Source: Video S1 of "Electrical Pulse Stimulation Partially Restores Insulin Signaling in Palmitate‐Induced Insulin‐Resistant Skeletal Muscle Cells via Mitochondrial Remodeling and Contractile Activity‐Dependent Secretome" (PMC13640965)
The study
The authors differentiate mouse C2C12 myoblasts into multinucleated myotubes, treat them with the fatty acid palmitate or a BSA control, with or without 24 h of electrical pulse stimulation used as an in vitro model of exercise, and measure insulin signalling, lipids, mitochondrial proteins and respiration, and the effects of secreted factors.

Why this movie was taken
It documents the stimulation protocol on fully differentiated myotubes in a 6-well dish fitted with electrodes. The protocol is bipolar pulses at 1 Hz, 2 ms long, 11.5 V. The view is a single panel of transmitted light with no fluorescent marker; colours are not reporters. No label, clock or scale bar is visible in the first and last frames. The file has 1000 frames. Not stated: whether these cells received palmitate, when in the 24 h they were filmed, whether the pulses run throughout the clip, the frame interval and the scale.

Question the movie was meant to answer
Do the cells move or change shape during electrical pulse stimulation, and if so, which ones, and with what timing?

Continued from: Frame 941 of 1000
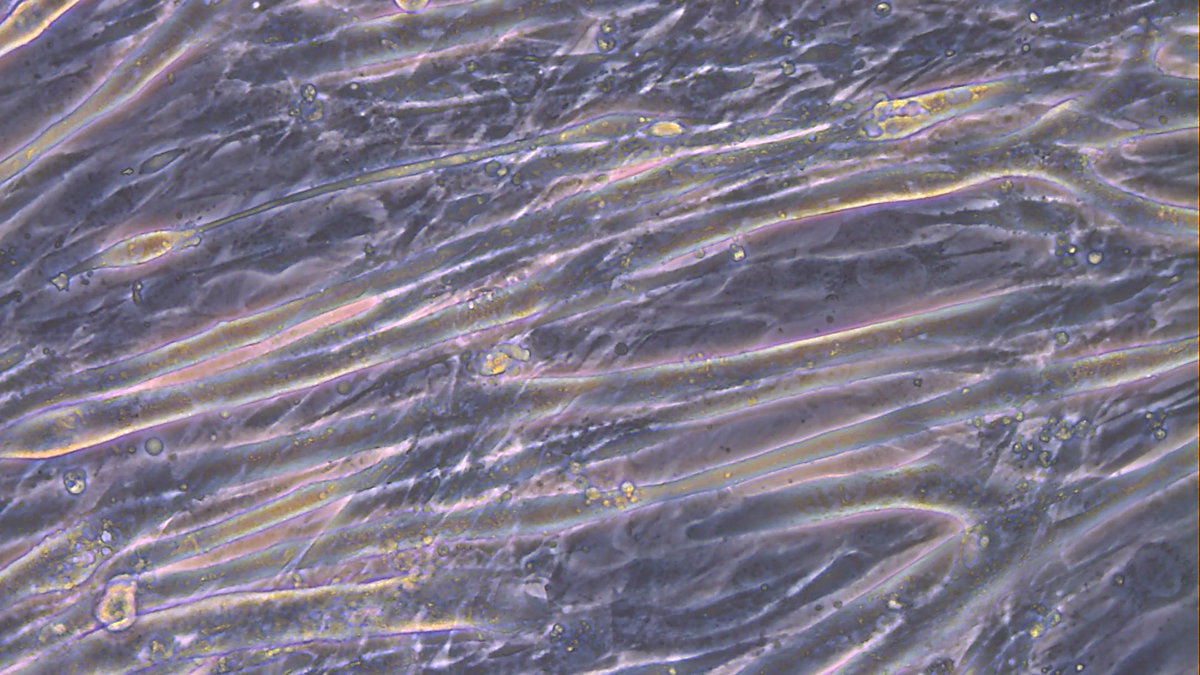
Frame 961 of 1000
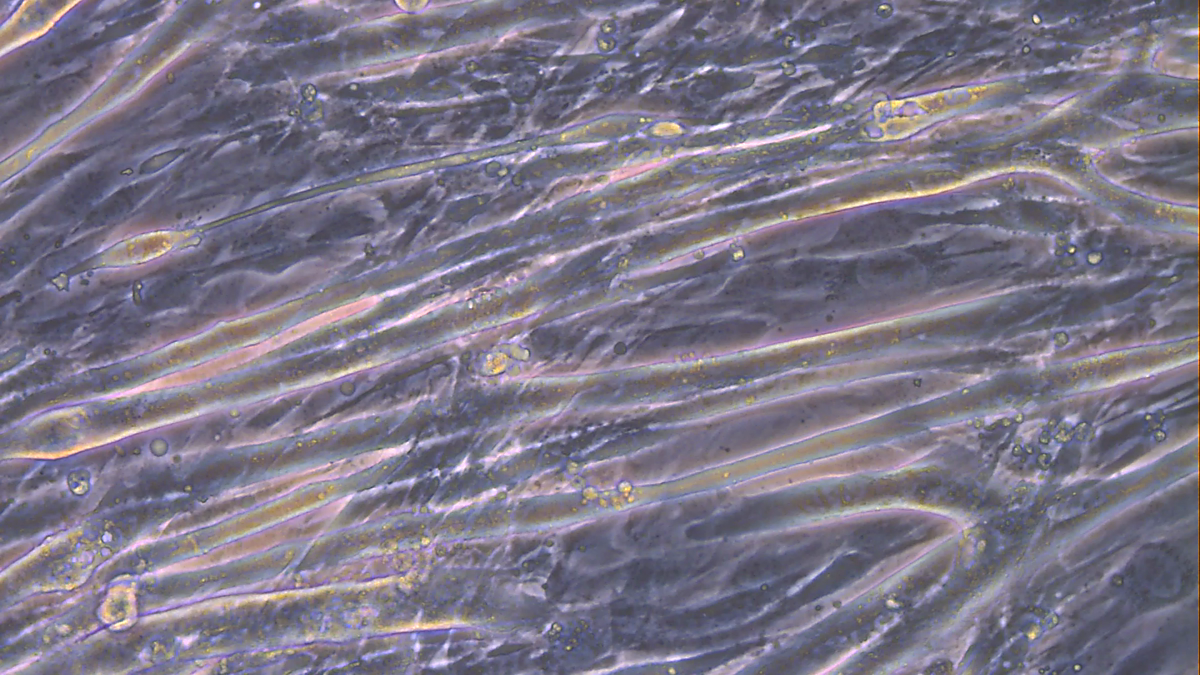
The myotube bundle rests through frame 958 and then fires again, so frame 961 catches its cells shortened. The round vesicle between the cables and the smaller one near the upper cable are still from 941 to 958, then both are displaced along the long axis at 961, 30 frames after the displacement at 931. Displaced frames from 841 to 961 now make five evenly spaced beats, with no missed or extra contraction between them.

The rounded body touching the lower cable is pulled the same way as the vesicles, while the granule cluster on the long myotube shifts the opposite way. The broad cable end fattens by a few per cent of its width, as expected if the cell thickens while myosin shortens it, although part of the bulge comes from the end sliding along its axis. The fork's crotch also alters in this frame, while the spindle-shaped cell stays still. Selective, synchronous twitching still favours the field pulse as trigger, although neither pulse nor calcium is shown.

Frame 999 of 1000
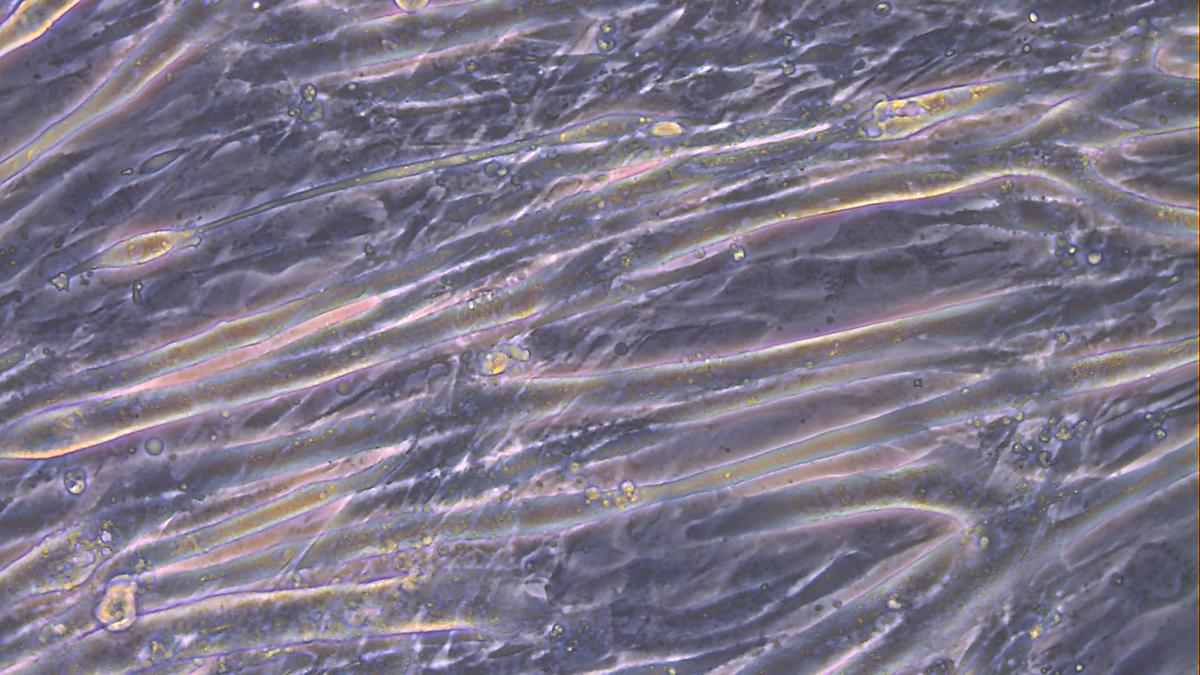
The myotube bundle relaxes from the contraction at frame 961, rests, then twitches once more and is back at rest by frame 999. The round vesicle between the cables and the smaller one near the upper cable are nearly back by 967, still from 974 to 986, displaced along the long axis at 993 and returned by 999. Frame 993 falls within the brief hold expected for a beat starting near 991, so the 30-frame rhythm lasts to the end of the clip.

Between 961 and 999, the vesicle and the granule cluster on the long myotube move apart again, and the broad cable end slims as the cells re-extend. The spindle-shaped cell stays still. The movie thus shows selected myotubes twitching regularly, with no visible fatigue, contracture or detachment. Field pulses reopening RyR1 once per beat are the likeliest cause, but neither pulses nor calcium are shown, and 1 Hz cannot be confirmed without the frame interval.

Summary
In these C2C12 myotubes, depolarisation should move Cav1.1, which opens RyR1. Calcium then lets myosin shorten the cell until SERCA clears it; none of these steps is measured here. The myotube bundle caught shortened at frame 1 relaxes by about frame 11. It then begins 33 further twitches, from frame 31 to 991, one every 30 frames with no missed or extra beat. Each twitch in the bundle rises within about three frames, holds briefly and is largely over by about ten, leaving more than half of the cycle at rest. Other myotubes keep the same beat but not the same shape: the fork and the hairpin relax somewhat later, and the thick myotube at the corner near the spindle-shaped cell stays shortened longest. The broad cable end fattens by only a few per cent during shortening (frames 1, 391), then slims at rest (749, 881, 999). Amplitude in the bundle, hairpin and fork and the resting positions stay nearly constant, with no visible contracture, detachment or rundown. Sarcomeres in these myotubes are therefore probably mature enough to contract and recover repeatedly, although they are not resolved.

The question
Yes, some cells move and change shape, but the movie answers only partly. The bundle, the fork, the hairpin-shaped myotube, the midfield cable and the corner myotube all twitch clearly; the corner myotube and the fork's arch move more than the bundle's round vesicle. The spindle-shaped cell stays nearly still, while flat cells, vesicles and the rounded body beside the cables are probably dragged. Frames 838 to 848 and 868 to 881 show the twitch best; 781 and 841 show bundle and fork displaced together. The timing is one twitch per 30 frames, which would be 1 Hz only if the file plays in real time at 30 frames per second. Beat time slides against the frames smoothly, by only a small fraction of a frame per cycle; two abrupt steps are shared by the separate myotubes tracked and probably come from the recording. Such regularity, and synchrony among separate myotubes, make pacing very likely. In other C2C12 cultures, pulsed contractions follow the pulses, though a few myotubes also contract unprompted (PMC3534077). Without pulse marks or an unstimulated control it remains unproven.

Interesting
1. The fork, bundle, hairpin and corner myotube start to shorten within about two frames of each other despite their separation. A field pulse exciting all of them is likely; gap junctions or mechanical pull are possible. Pulse-synchronised calcium imaging, with pulses switched off, a gap-junction blocker or a myosin inhibitor, would separate these.

2. Contraction is selective: the spindle-shaped cell stays still while nearby cables shorten. I am confident of the difference, less so of its cause. The cell may lack sarcomeres or calcium handling, or be excited without visible shortening. Calcium imaging followed by α-actinin and myosin heavy chain staining of the same cells would tell. Measurements on the whole dish would then average responders and non-responders.

3. Relaxation differs between synchronous myotubes: displacement stays above half its peak for about six frames beside the bundle and about ten in the corner myotube. Embryonic myosins have slower relaxation kinetics than adult ones (PMC10427763), so maturity could differ; SERCA content, load or attachment could also explain it. Calcium imaging with myosin isoform staining of the same cells could distinguish these.

4. The vesicle and the granules farther along the bundle converge at each twitch, closing the distance between them by about 2%, and flat cells seem to be tugged. Rhythmic stretch might signal to non-contracting cells; this is speculative. Strain mapping with YAP localisation, with and without blebbistatin, could test it.

